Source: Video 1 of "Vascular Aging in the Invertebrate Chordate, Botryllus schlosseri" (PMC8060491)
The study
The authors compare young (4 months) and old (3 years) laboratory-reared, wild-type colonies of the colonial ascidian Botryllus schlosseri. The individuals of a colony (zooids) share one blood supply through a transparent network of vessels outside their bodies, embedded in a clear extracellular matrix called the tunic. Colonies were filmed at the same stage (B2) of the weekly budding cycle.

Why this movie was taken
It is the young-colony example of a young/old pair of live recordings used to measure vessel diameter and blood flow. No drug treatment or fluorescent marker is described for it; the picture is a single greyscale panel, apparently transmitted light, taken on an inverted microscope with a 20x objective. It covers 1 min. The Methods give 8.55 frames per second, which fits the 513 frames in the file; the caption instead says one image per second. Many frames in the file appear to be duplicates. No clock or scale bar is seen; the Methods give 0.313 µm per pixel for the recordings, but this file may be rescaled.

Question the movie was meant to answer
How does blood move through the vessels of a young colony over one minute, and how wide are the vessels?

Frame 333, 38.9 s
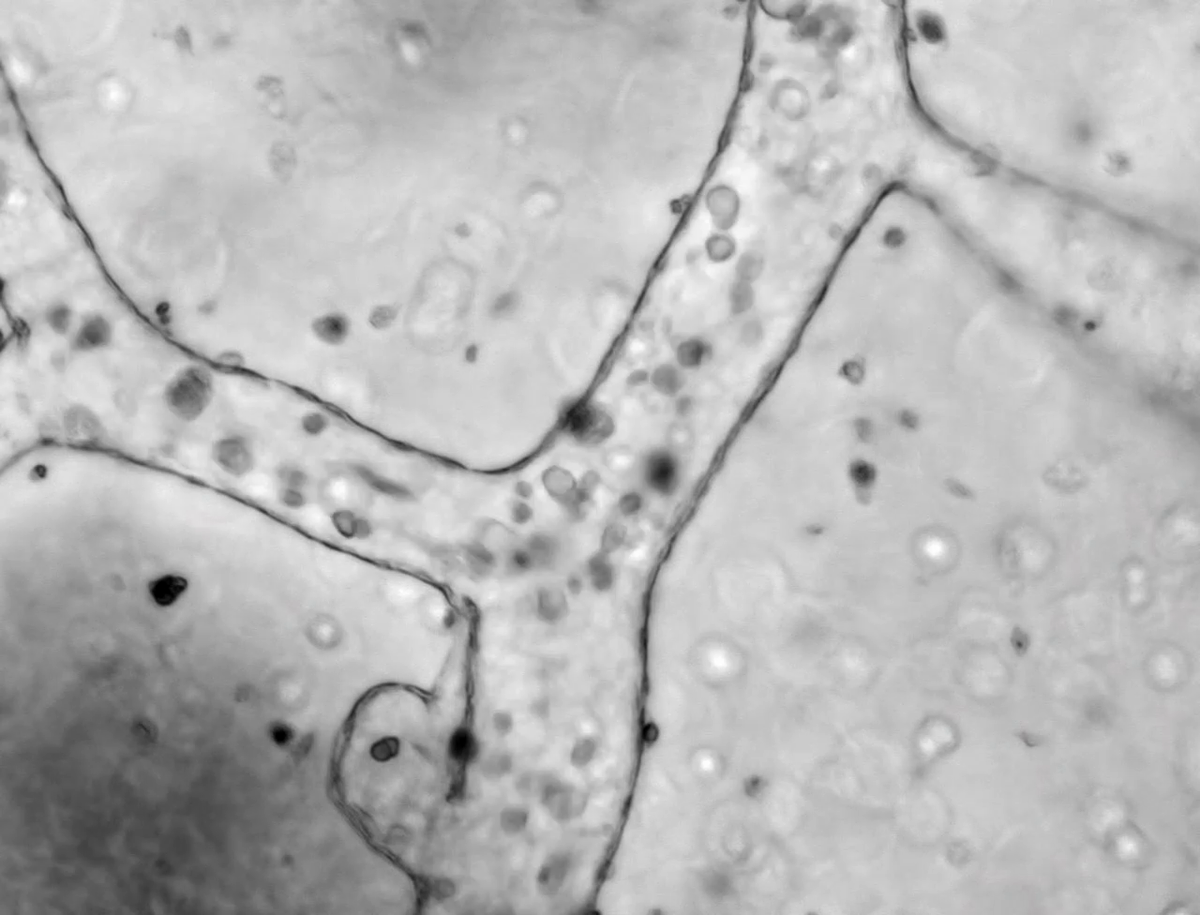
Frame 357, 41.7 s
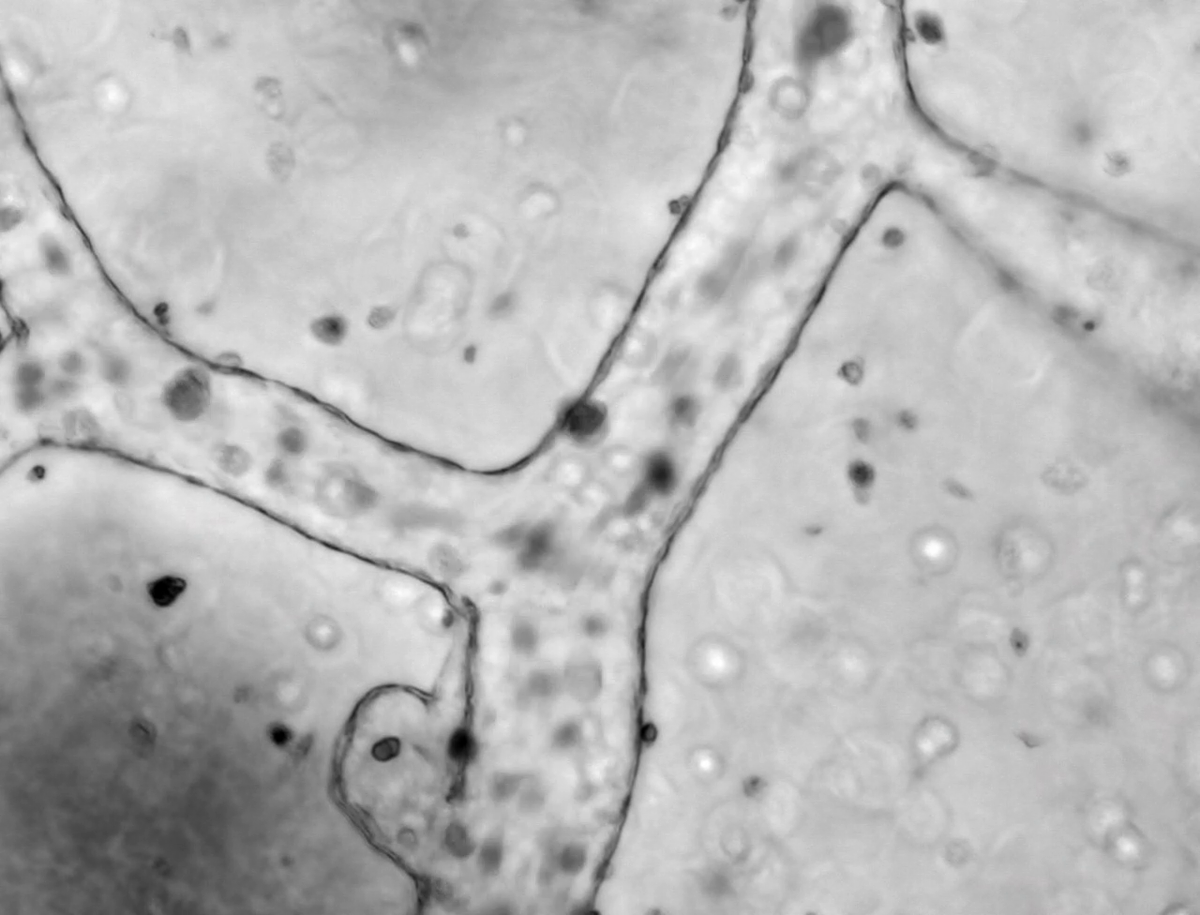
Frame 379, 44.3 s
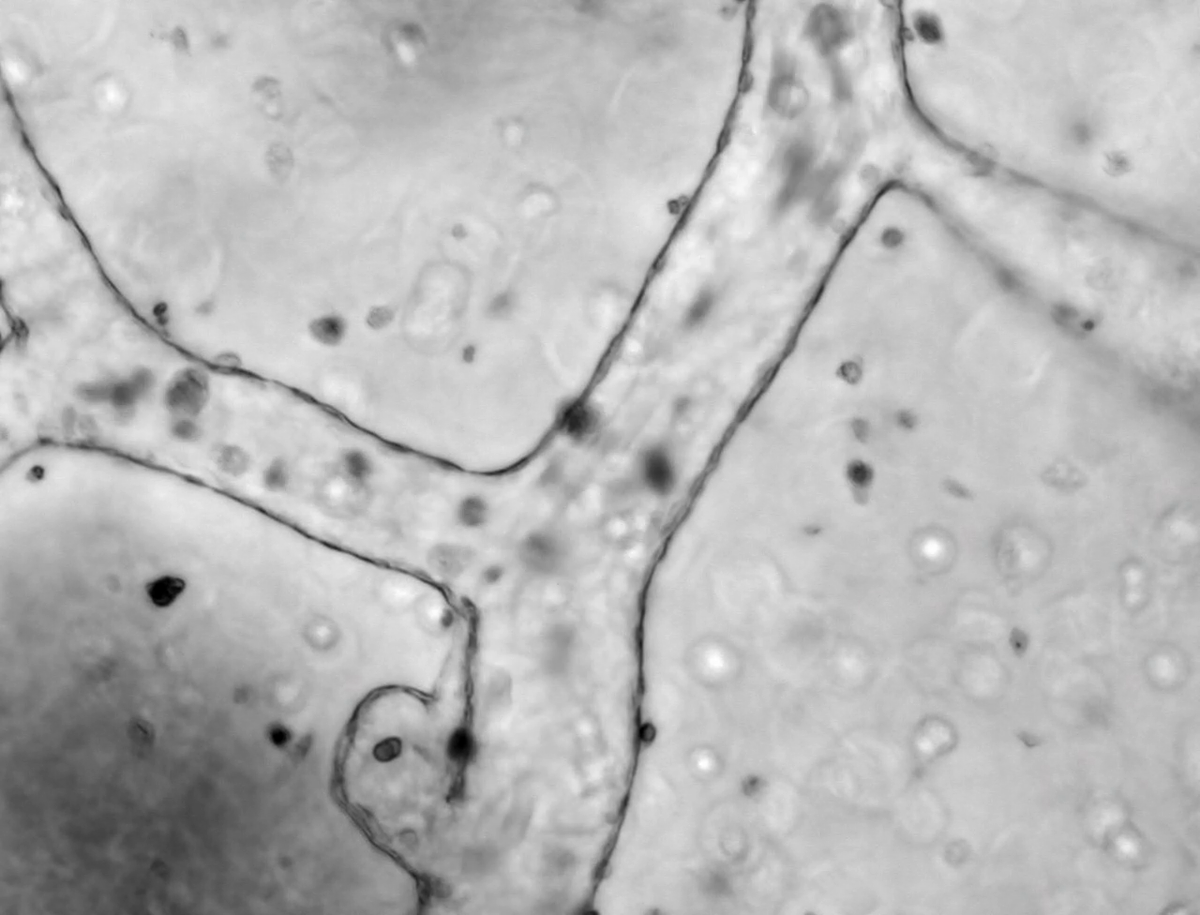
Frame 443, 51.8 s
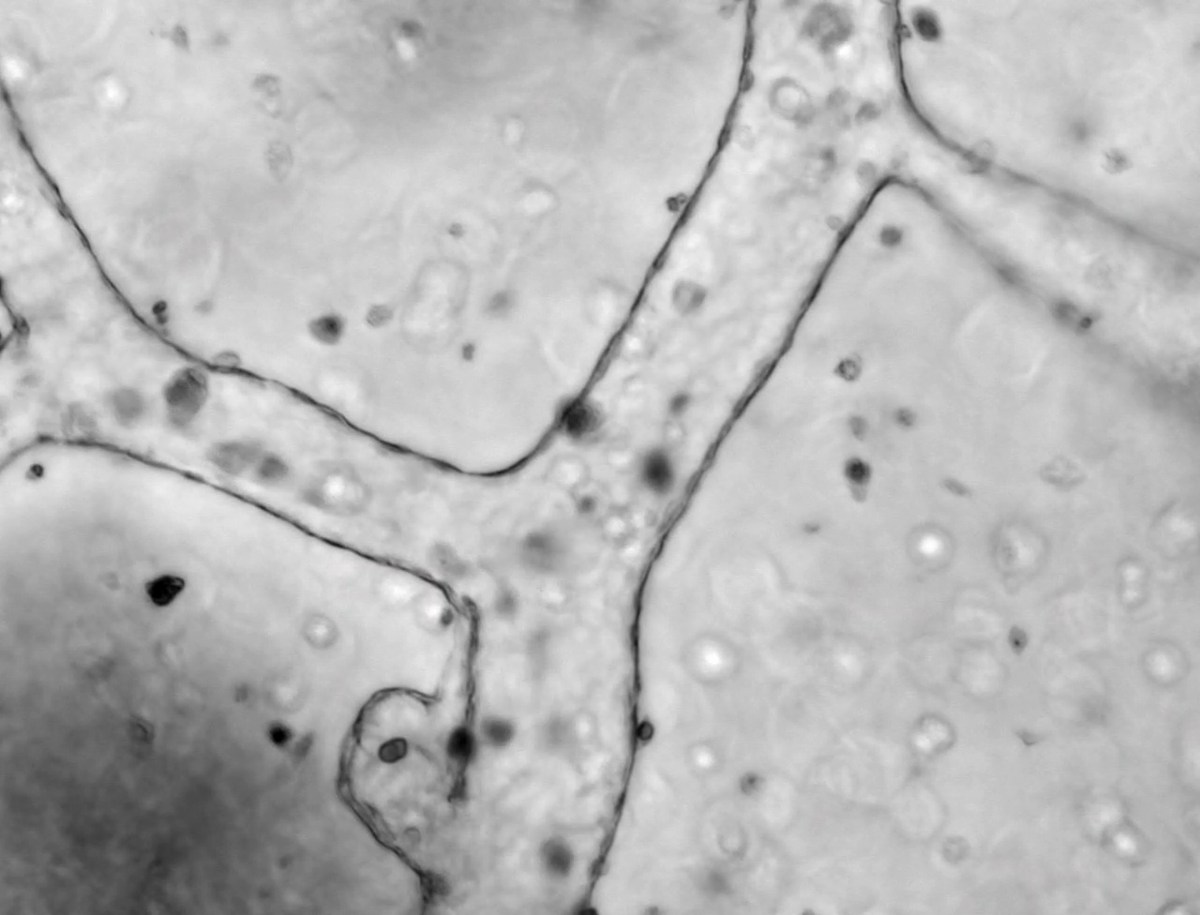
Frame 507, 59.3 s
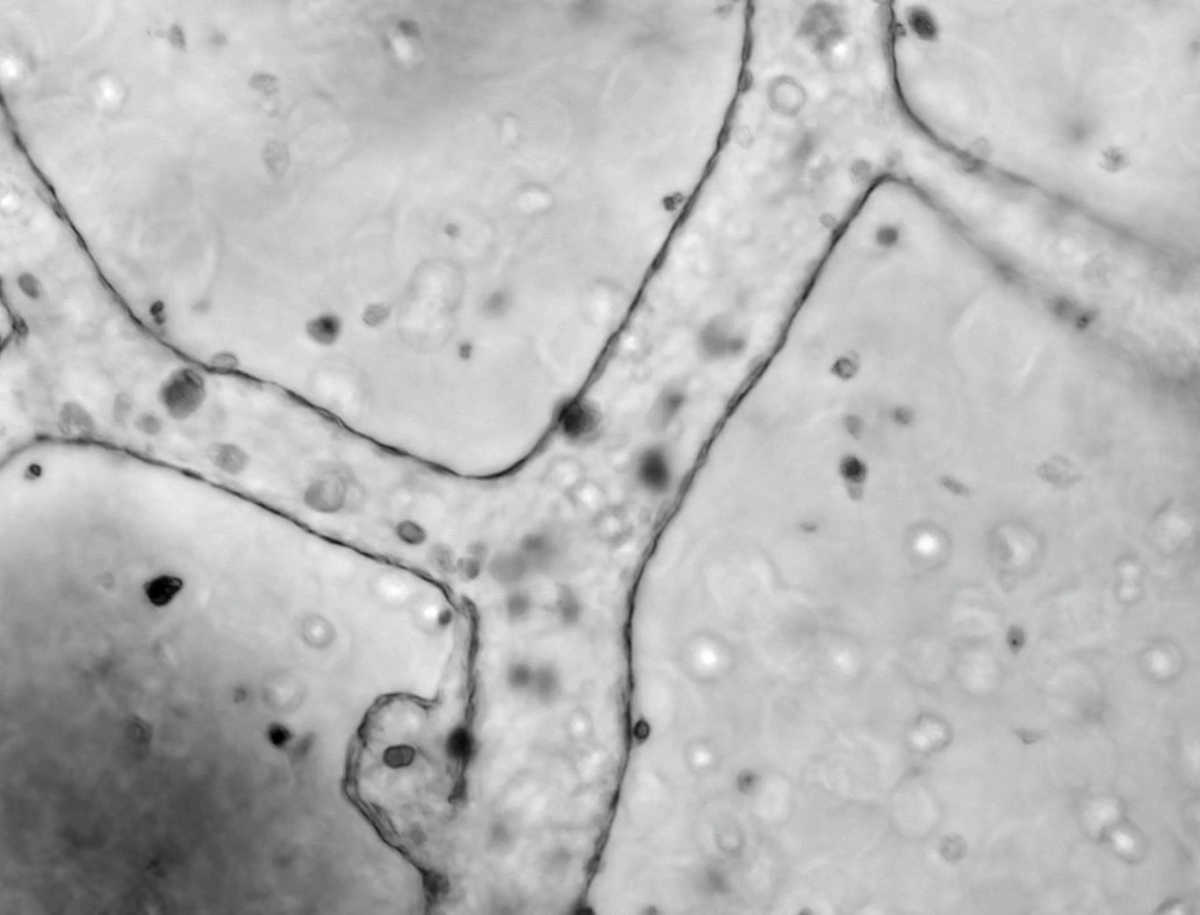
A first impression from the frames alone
Every vessel narrows within one minute. Seen: on the published scale the lower limb falls from about 56 to 49 µm, the upper limb from 50 to 45 µm and the side branch from about 39 to 35 µm, mostly after 38 s. Known: Botryllus vessels and ampullae contract slowly and synchronously at about 0.01 Hz, most clearly at takeover. This colony is described as stage B2, so a slow tone cycle here would deserve attention. Inference: this is part of a contraction cycle, or elastic recoil as blood volume leaves. Vessel width then depends on when it is measured, which matters for a young/old comparison.

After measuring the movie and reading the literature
Three sea squirt vessels narrow within one minute
In one filmed young sea-squirt colony, the three measured vessels meeting at a junction narrow by about 7 to 16 per cent within a minute, probably as part of the slow vessel contractions already known in this animal, although passive emptying has not been ruled out.

What could not be tested comes first: there is no inhibitor, pressure or heart record and no full cycle in the young movie. The narrowing is seen; its cause and rhythm are inferred.

In this young colony, 24 of 24 cross-sections of three vessels at one junction narrow by 7.2-16.4% during the minute. The fourth, blurred branch was not measured. Noise is about a tenth of a pixel against falls of 10-27 pixels. Two thirds or more of the change follows 38 s and the end is still narrowing. The start is uneven: 15-27 s in the lower limb and inner side branch, 34-42 s in the upper limb and outer side branch.

This is mainly tissue movement. Marks on opposite sides of vessels approach, while part of the tunic to the right stretches; other tunic pairs hardly change or shorten, so the strain is uneven. Some walls and the right tunic soften, leaving room for a small focus contribution.

The one old vessel narrows, partly re-widens and narrows again in 5 of 5 well-tracked sections; three poorly tracked sections are less clear. Width therefore changes within that recording too, in both directions.

The best account, at about 60%, is the slow contraction known in this species, measured in ampullae at about 0.011 Hz, strongest at takeover and still present at A3, with about 30 s in a preprint. Two things fit poorly: published ampullae are synchronous while these branches are staggered, and the old and young vessels do not suggest one period. Passive recoil, about 35%, stays open because in-vessel motion fades as narrowing is fastest. Against it, narrowing starts during brisk flow, time courses differ between sites, and mean width does not step with abrupt tunic events; single sections did change by up to 1.7% there.

The source paper, in the passages and figures opened, does not report this: Figures 1 and 2 and Supplementary Figure 1 show no width against time. Its single width per vessel comes from a minimum projection, which here lies near the widest state (192.5-193.5 px against 161-166.5 px at the end). The reported age difference (49.6 against 37.3 µm) is larger than this swing and both ages used one method, so it is not overturned.

Nearest known work is PMC9720745. What is left as new is modest: the size and staggered start of calibre change in connecting vessels at B2, from one event. Ten-minute recordings at several stages, with pressure or heart activity and an inhibitor, would decide.

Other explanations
1. Passive recoil or volume leaving (about 35%, not excluded; pressure test cannot be run). For: motion in the vessels falls after about frame 430, when narrowing is fastest; contraction elsewhere could withdraw blood; unequal or nonlinear compliance could give the stagger. Against: narrowing starts while flow is still brisk; little mean response to abrupt events; unequal time courses.
2. Focus or z-shift as main cause (about 3%). For: softening of some walls and right tunic. Against: tissue marks across vessels approach; the old vessel re-widens with flat tunic sharpness. No z-stack exists.
3. Stage drift, scaling or compression (under 1%). Drift is shared by both walls; no frozen frames; local stretch argues against uniform scaling.
4. Tunic pulled by zooid movement (about 5%, overlaps 1). For: abrupt tunic steps and uneven tunic strain. Against: mean width does not step with them.

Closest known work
Nearest: PMC9720745 (opened; J Exp Biol 2022). Same: Botryllus, slow rhythmic contraction of the vascular network, thought to come from vascular epithelium; 0.011 ± 0.002 Hz; clearest at takeover, still present at A3. Differs: measured as ampulla brightness and synchronous; it does not, in the passages read, give the calibre of connecting vessels at B2. Left as new: amount of width change in connecting vessels (24 sections, one junction) and its staggered start.
PMC13596531 (opened at vascular passages; preprint): ampulla rhythm unaffected by curare, about 30 s period. Differs: no vessel calibre in those passages.
PMC10649753 (abstract opening only): active contraction of Halocynthia tunic; other species and tissue.
PMC8060491 (source, opened): static diameter only. Mackie and Singla 1983 and De Santo and Dudley 1969 known here only as cited in PMC9720745.

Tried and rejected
Frozen frames as cause (none). Global scaling and focus drift as sole cause. My earlier statement that width changes by less than 1% across the frame-243 surge was true of seven sections; with 23 sections single values reach +1.4% there and -1.7% at frame 275, so it is withdrawn in that form. Earlier old-movie trough-to-peak gains of 4-11% included site m4, whose second tracking fails at some frame; now restricted to five sections, 3.1-5.6%. Thin old side vessel: tracker jumps, set aside. Axial flow speeds alias when flow is fast, so used only for slow, fast and reversal. Period of the young colony: not measurable.

